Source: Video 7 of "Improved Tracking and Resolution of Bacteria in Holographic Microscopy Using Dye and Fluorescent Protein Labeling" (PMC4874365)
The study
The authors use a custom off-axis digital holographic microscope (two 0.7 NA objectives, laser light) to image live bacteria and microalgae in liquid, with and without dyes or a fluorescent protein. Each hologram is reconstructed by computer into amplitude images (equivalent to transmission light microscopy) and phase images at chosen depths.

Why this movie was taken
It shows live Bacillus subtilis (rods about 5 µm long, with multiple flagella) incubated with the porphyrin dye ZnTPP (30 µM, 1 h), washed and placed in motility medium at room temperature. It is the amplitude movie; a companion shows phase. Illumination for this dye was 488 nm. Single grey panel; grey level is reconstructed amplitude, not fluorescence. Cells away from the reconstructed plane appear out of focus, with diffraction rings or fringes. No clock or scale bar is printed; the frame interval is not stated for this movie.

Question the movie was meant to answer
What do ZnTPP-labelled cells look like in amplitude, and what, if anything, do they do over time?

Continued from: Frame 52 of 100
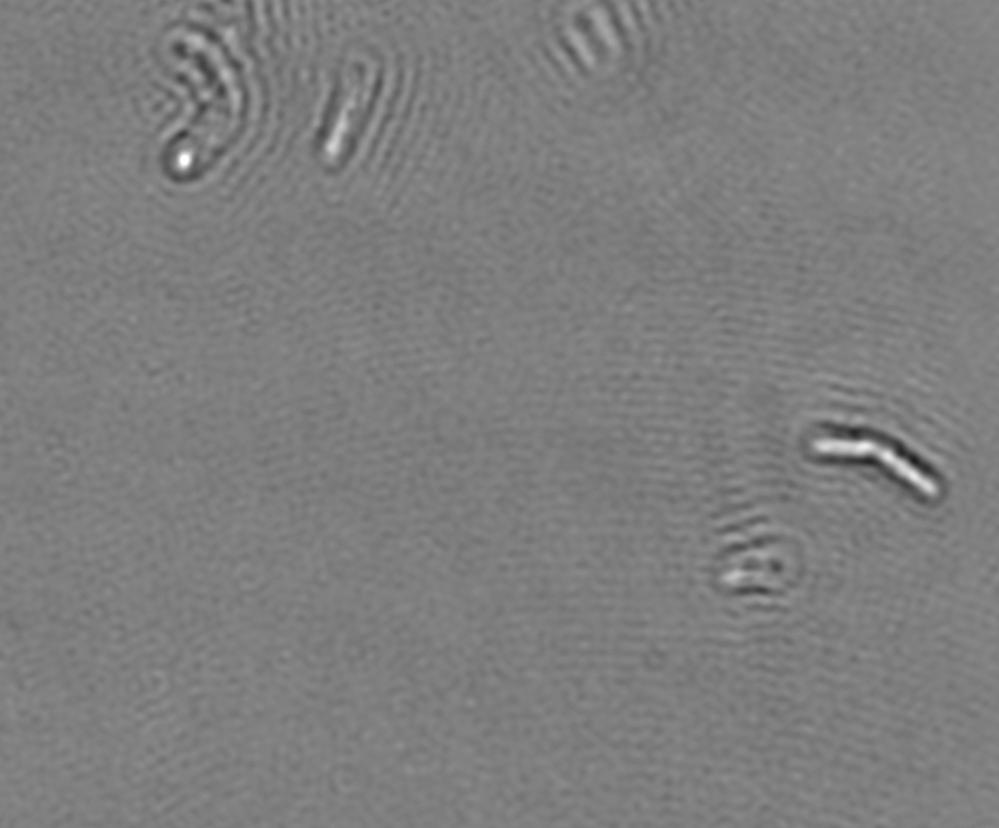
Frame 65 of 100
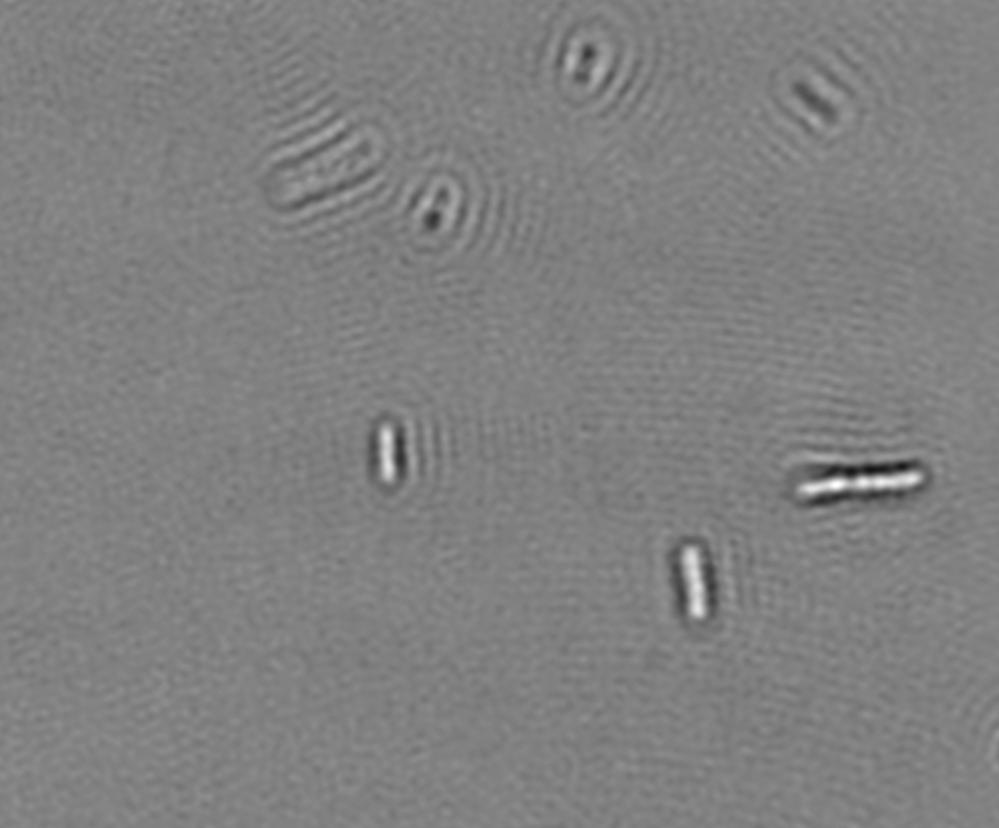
The labelled bacteria are still swimming, and one short rod may have met a surface head-on. Below the hinged rod, it turns from a defocused side view to end-on, stays there with little movement for at least five frames, then lies flat in focus and moves off within about 40 degrees of its earlier course rather than turning back. Because its ring hardly changes while upright, it was probably not swimming far in depth. Its flagella may have pressed it against a wall, although a stuck pole or a pause before a tumble could look similar.

Two newcomers on the long cell's side and a third near the opposite edge swim steadily while the upright rod pauses. Allowing for frames that are exact repeats, one of them covers just over a body length at nearly every step, so the upright rod's stillness is its own and no shared burst occurs.

The hinged rod first turns with its bend nearly fixed, then straightens without lengthening, which favours rolling of a stiff bend. The cell that sat at the field edge has drifted fully into view as a larger defocused rod, turning but barely advancing. The long curved cell swims out of the field, and no cell visibly lyses.

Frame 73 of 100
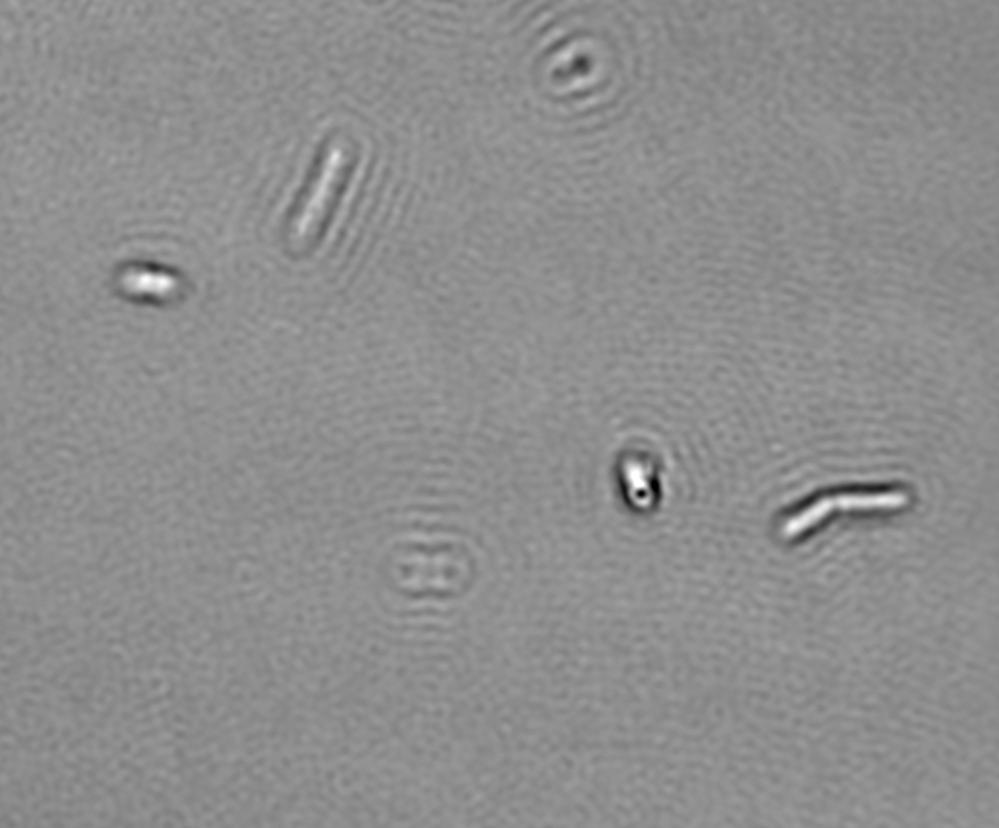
The labelled bacteria are still swimming. A short rod beside the larger defocused cell passes over or under it and comes into sharp focus beyond, covering about five body lengths if I have kept its identity through the overlap. The larger cell turns and sharpens with little advance, so it is mainly changing orientation and depth.

The rod that lay flat after standing upright now swims away from the hinged cell. Its axis swings one way and partly back, then within a frame it pitches steeply and shifts about half a body length on a sharply different heading. That is a good tumble candidate, although wobble or a surface could contribute. Another rod swims out of focus, while a tilted cell near the edge turns almost in place, perhaps tethered or pressed to a wall.

The hinged rod bends again on the same side, from nearly straight to about 30 degrees, and its tips again come no closer. A stiff bend tilting back into view fits this, but one rolling fully would sometimes appear on the opposite side, so the cell probably rocks rather than spins. No cell visibly lyses.

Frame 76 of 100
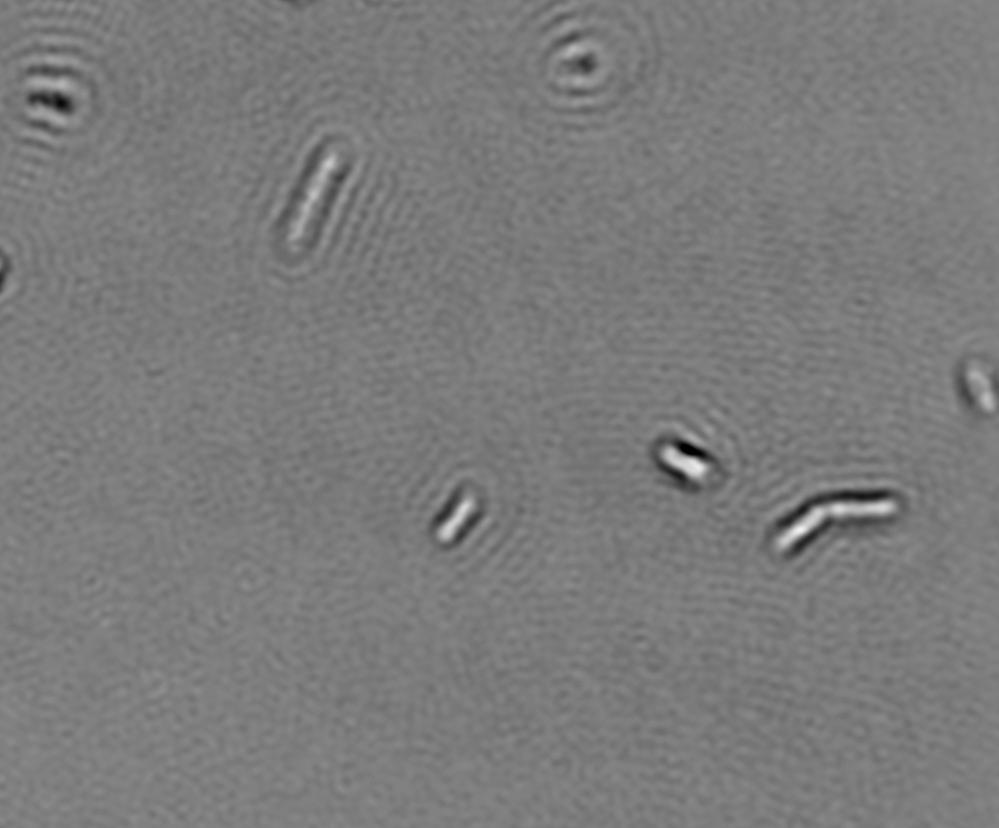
The labelled bacteria keep swimming, and the short rod beside the hinged cell completes its turn. From its steep tilt it stands end-on as a ring, then lies over on a clearly different axis, shifting less than a body length. A turn with so little travel still fits a tumble, in which the flagellar bundle loosens before reforming. Yet this is its second upright pose, so a strong wobble or repeated contact with a surface is also plausible, and only a sustained run on the new axis would favour a tumble.

A faint, defocused rod sharpens as it moves about a body length along its new diagonal axis, so it is probably swimming through depth into the focal plane. Another rod covers roughly two body lengths and leaves the field, its axis rocking slightly, while two newcomers enter.

The hinged rod only drifts, its bend nearly unchanged, so neither rolling nor flexing is evident now. The larger cell and the tilted one near the edge barely advance. No cell visibly lyses.

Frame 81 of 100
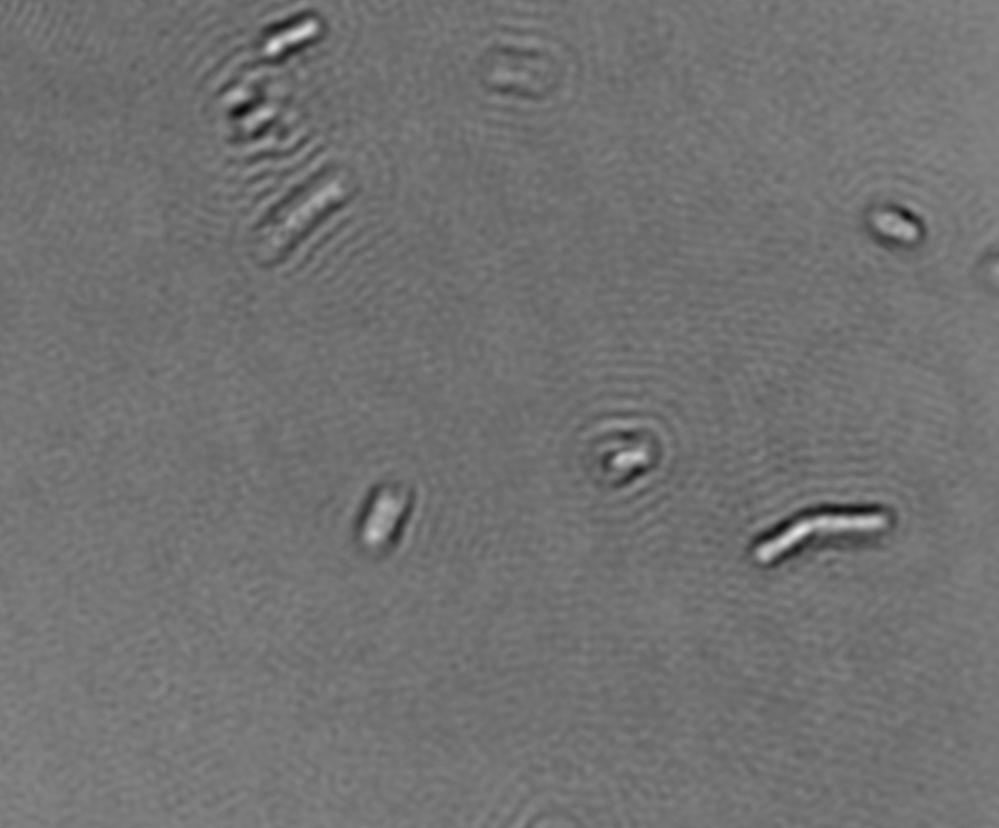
The labelled bacteria are still swimming, and one short rod now makes a tight U-turn that begins with a near stop. It moves hardly a tenth of a body length in one frame while its axis swings, then picks up speed as the axis keeps turning the same way, by about half a turn in all. Its path curves up, across and back within about one and a half body lengths, tighter than the earlier arcs. A tumble at the pause could have started the turn, but the continued rotation also needs off-axis thrust or drag at a nearby surface.

The short rod beside the hinged cell moves only about a body length along its new axis before foreshortening and blurring again. That is not the sustained run I asked for, so wobble or swimming through depth gains weight over a tumble.

The tilted cell near the edge lies over and moves about a body length, so my tethering idea is unlikely, at least as a lasting attachment. Another rod travels over two body lengths with its body oblique to its path. The larger cell mainly turns and blurs; the hinged rod drifts, its bend nearly unchanged. No cell visibly lyses.

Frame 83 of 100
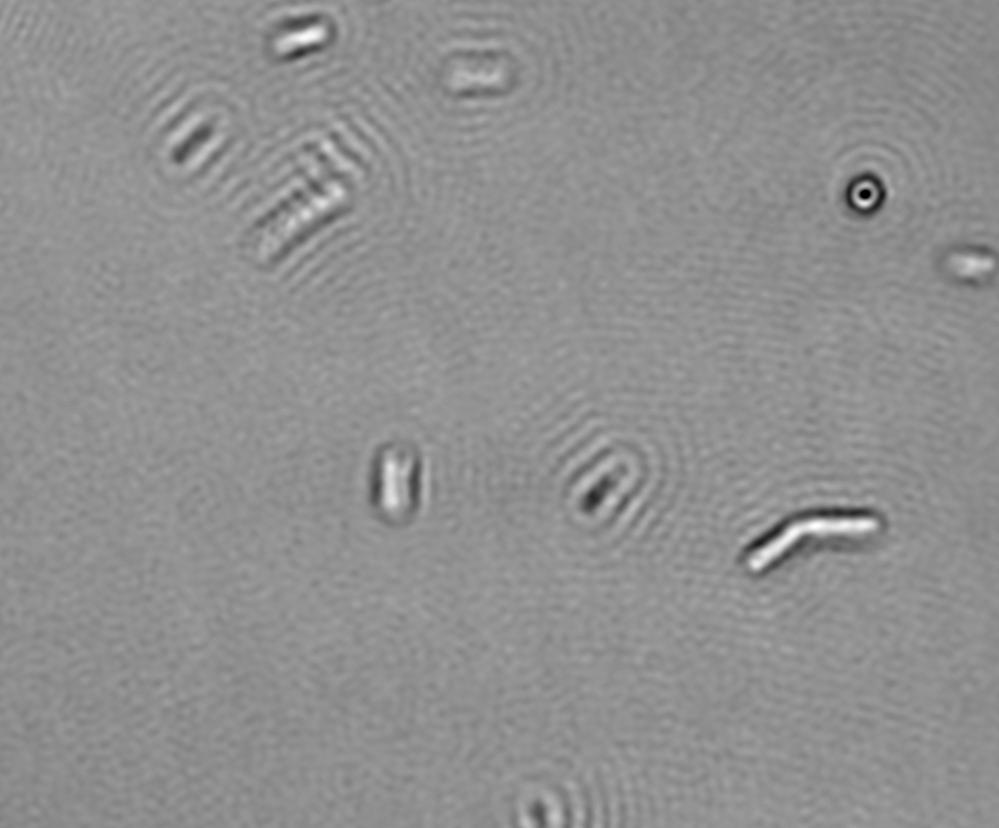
The labelled bacteria are still swimming and pitching in depth. The clearest case is a short rod near the field edge, which goes from lying obliquely to standing end-on within two frames while shifting less than a body length. Its compact ring is probably light passing down the full length of the cell. Rounding up from wall damage could look similar, but earlier rings lay back down as intact rods. A tumble, wobble or one pole meeting a surface could each upend it.

The short rod beside the hinged cell moves about half a body length as its axis swings and its core reverses contrast, so it has probably tilted or changed depth; still no sustained run. Two blurred cells now flank the larger one where there was a single tangled image, probably swimmers that overlapped and separated rather than a division, though I cannot trace them with confidence.

The larger cell and the hinged rod hardly advance, and the hinged rod's bend is almost unchanged. No cell visibly lyses.

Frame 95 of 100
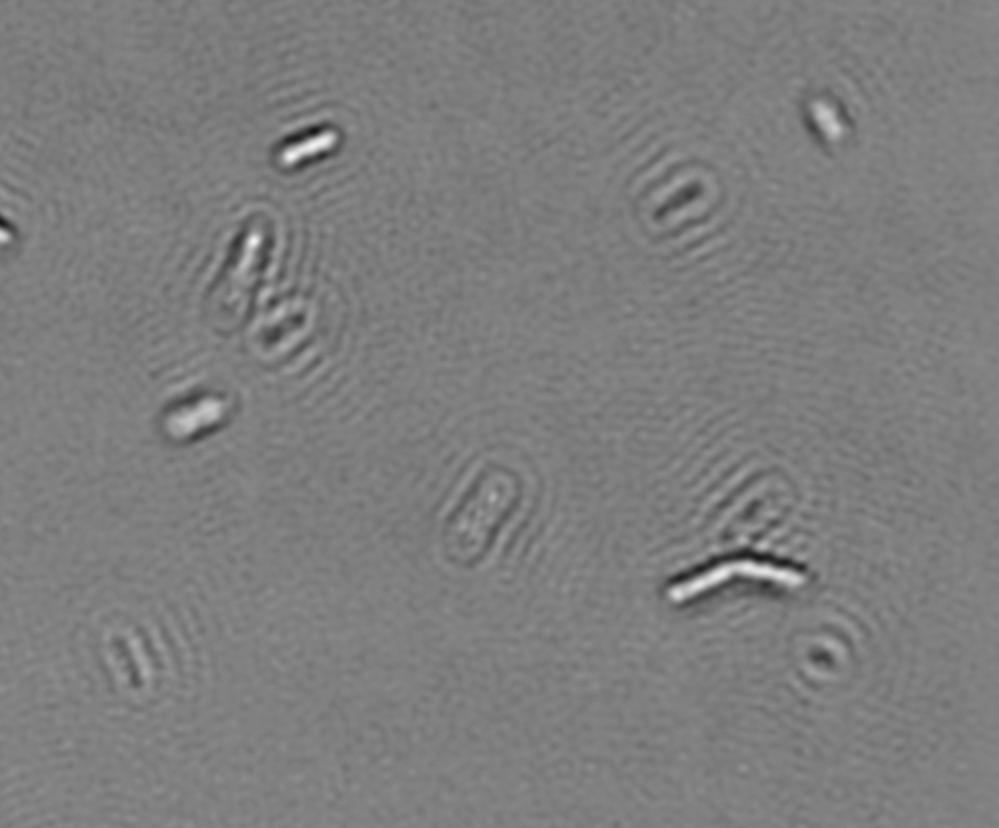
The labelled bacteria are still swimming, and one rod gives the best tumble candidate so far. Left of the hinged cell, it runs more than two body lengths, almost stops while other swimmers keep moving, then swings its axis sharply and runs over two body lengths on a new heading, partly back the way it came. A bundle loosening and reforming would produce this run-pause-run, although a surface turn remains possible.

The upright ring cell lies down as an intact rod and swims out of the field, so it had not rounded up from wall damage. The short rod nearest the hinged cell keeps changing axis without a sustained run, favouring wobble. Another rod swims about five body lengths and crosses the hinged cell without visibly deflecting it, probably at another depth.

The hinged rod and the larger cell shift by similar amounts in the same direction, so slow flow probably carries both. The hinged rod rotates with its bend angle nearly constant, as a stiff body would. No cell visibly lyses.

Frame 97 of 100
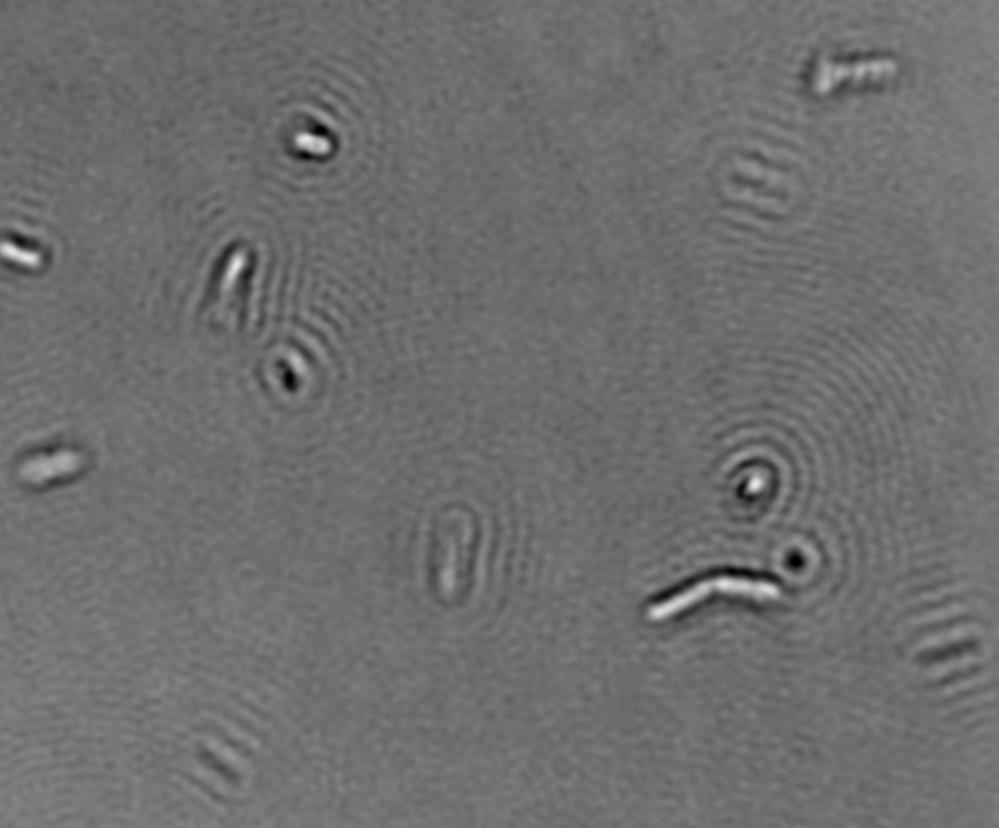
The labelled bacteria are still swimming, and steady runs now sit beside cells that turn almost in place. A rod below the larger cell covers over two body lengths in nearly equal steps along its own axis, as a bundled set of flagella would drive it. The rod above the larger cell instead swings its axis round and foreshortens with almost no travel, which a tumble, wobble or one pole held at a surface could each cause.

One short rod beside the hinged cell goes from an upright-looking side view to an end-on ring. Another, already steep, crosses the hinged cell's end and becomes a compact dark spot. The hinged cell is not visibly deflected, so it was probably at another depth. Near the field edge, a newcomer overlaps a tilted rod, but contact cannot be confirmed.

The hinged and larger cells again shift together by a similar amount, supporting slow flow, and the bend hardly changes. No cell visibly lyses.

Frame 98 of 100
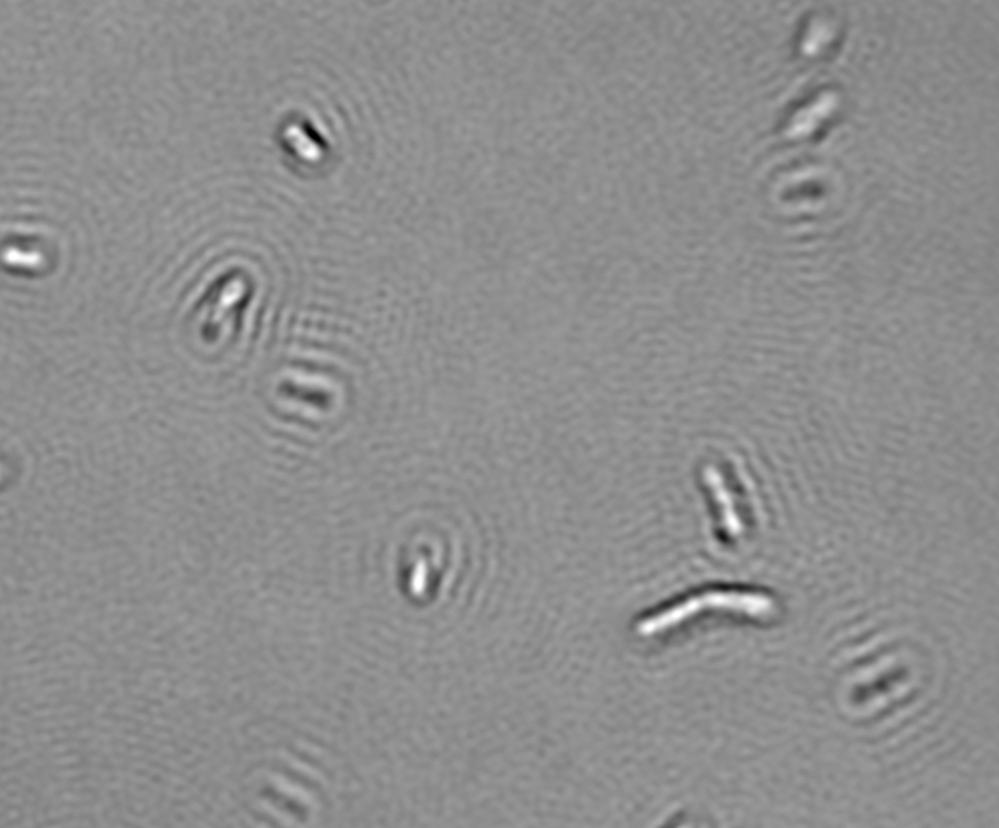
The labelled bacteria are still swimming, and the clearest change is the end-on cell above the hinged rod lying down. Within one frame its ring becomes an elongated, intact rod on a steep axis, its centre shifting less than a body length. That again argues against rounding up from wall damage; wobble, a tumble or release of one pole from a surface could each have tipped it.

The compact dark cell at the hinged rod's end is no longer separate, and that end looks broader. The swimmer probably overlaps it at another depth, although it may have left focus, and swelling of the hinged cell would be premature to claim.

The tangled image near the field edge resolves into two rods, so passing swimmers fit better than lasting attachment. The rod below the larger cell continues its run and is almost out of the field. The hinged and larger cells again shift similarly, the bend nearly unchanged, consistent with slow flow. No cell visibly lyses.

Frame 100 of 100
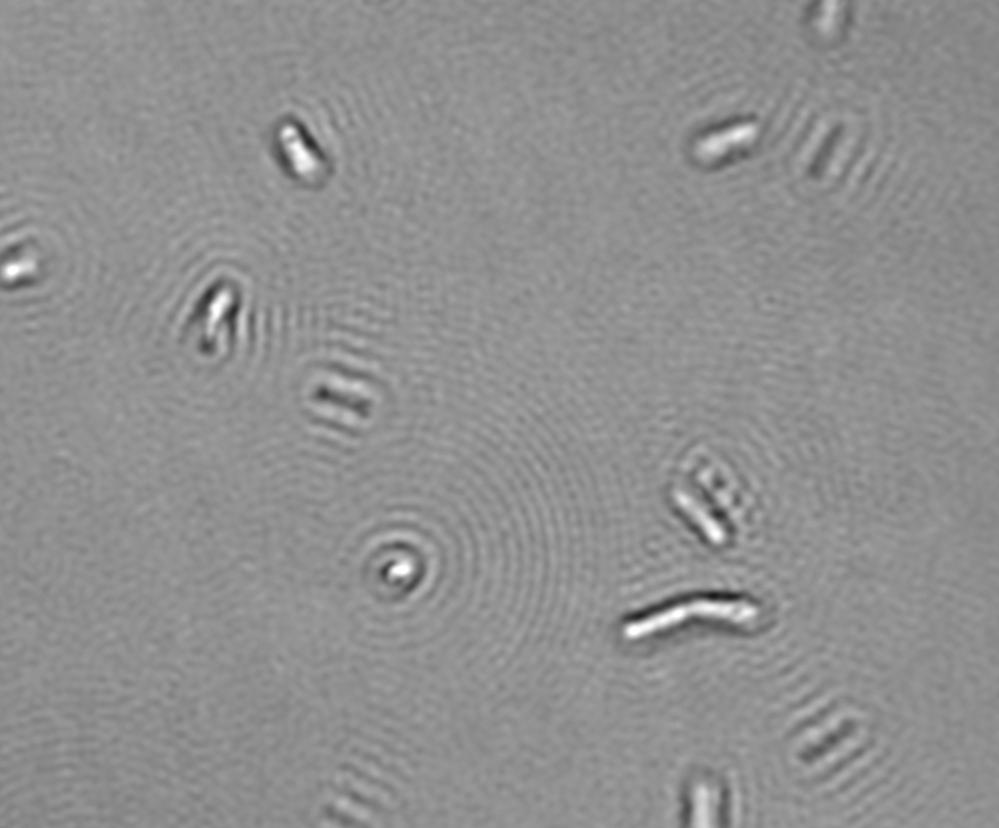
The labelled bacteria are still swimming at the end of the movie, so neither ZnTPP nor the 488 nm light has stopped the population's flagellar motors. A defocused rod between the larger and hinged cells advances about half a body length along its axis, opposite to the shared drift of those two, so it must be driving itself. Another, beyond the hinged cell, moves over a body length slightly oblique to its axis.

The rod left of the hinged cell tips from steep to end-on almost in place, while the one above it swings diagonal; wobble, a tumble or surface contact remain possible. The hinged cell's far end looks narrower again, so its earlier broadening was probably an overlapping swimmer, not swelling. Whether its bend hides a septum stays unresolved.

No cell visibly lyses, but without unlabelled cells or dye readout, subtler slowing or damage cannot be excluded.

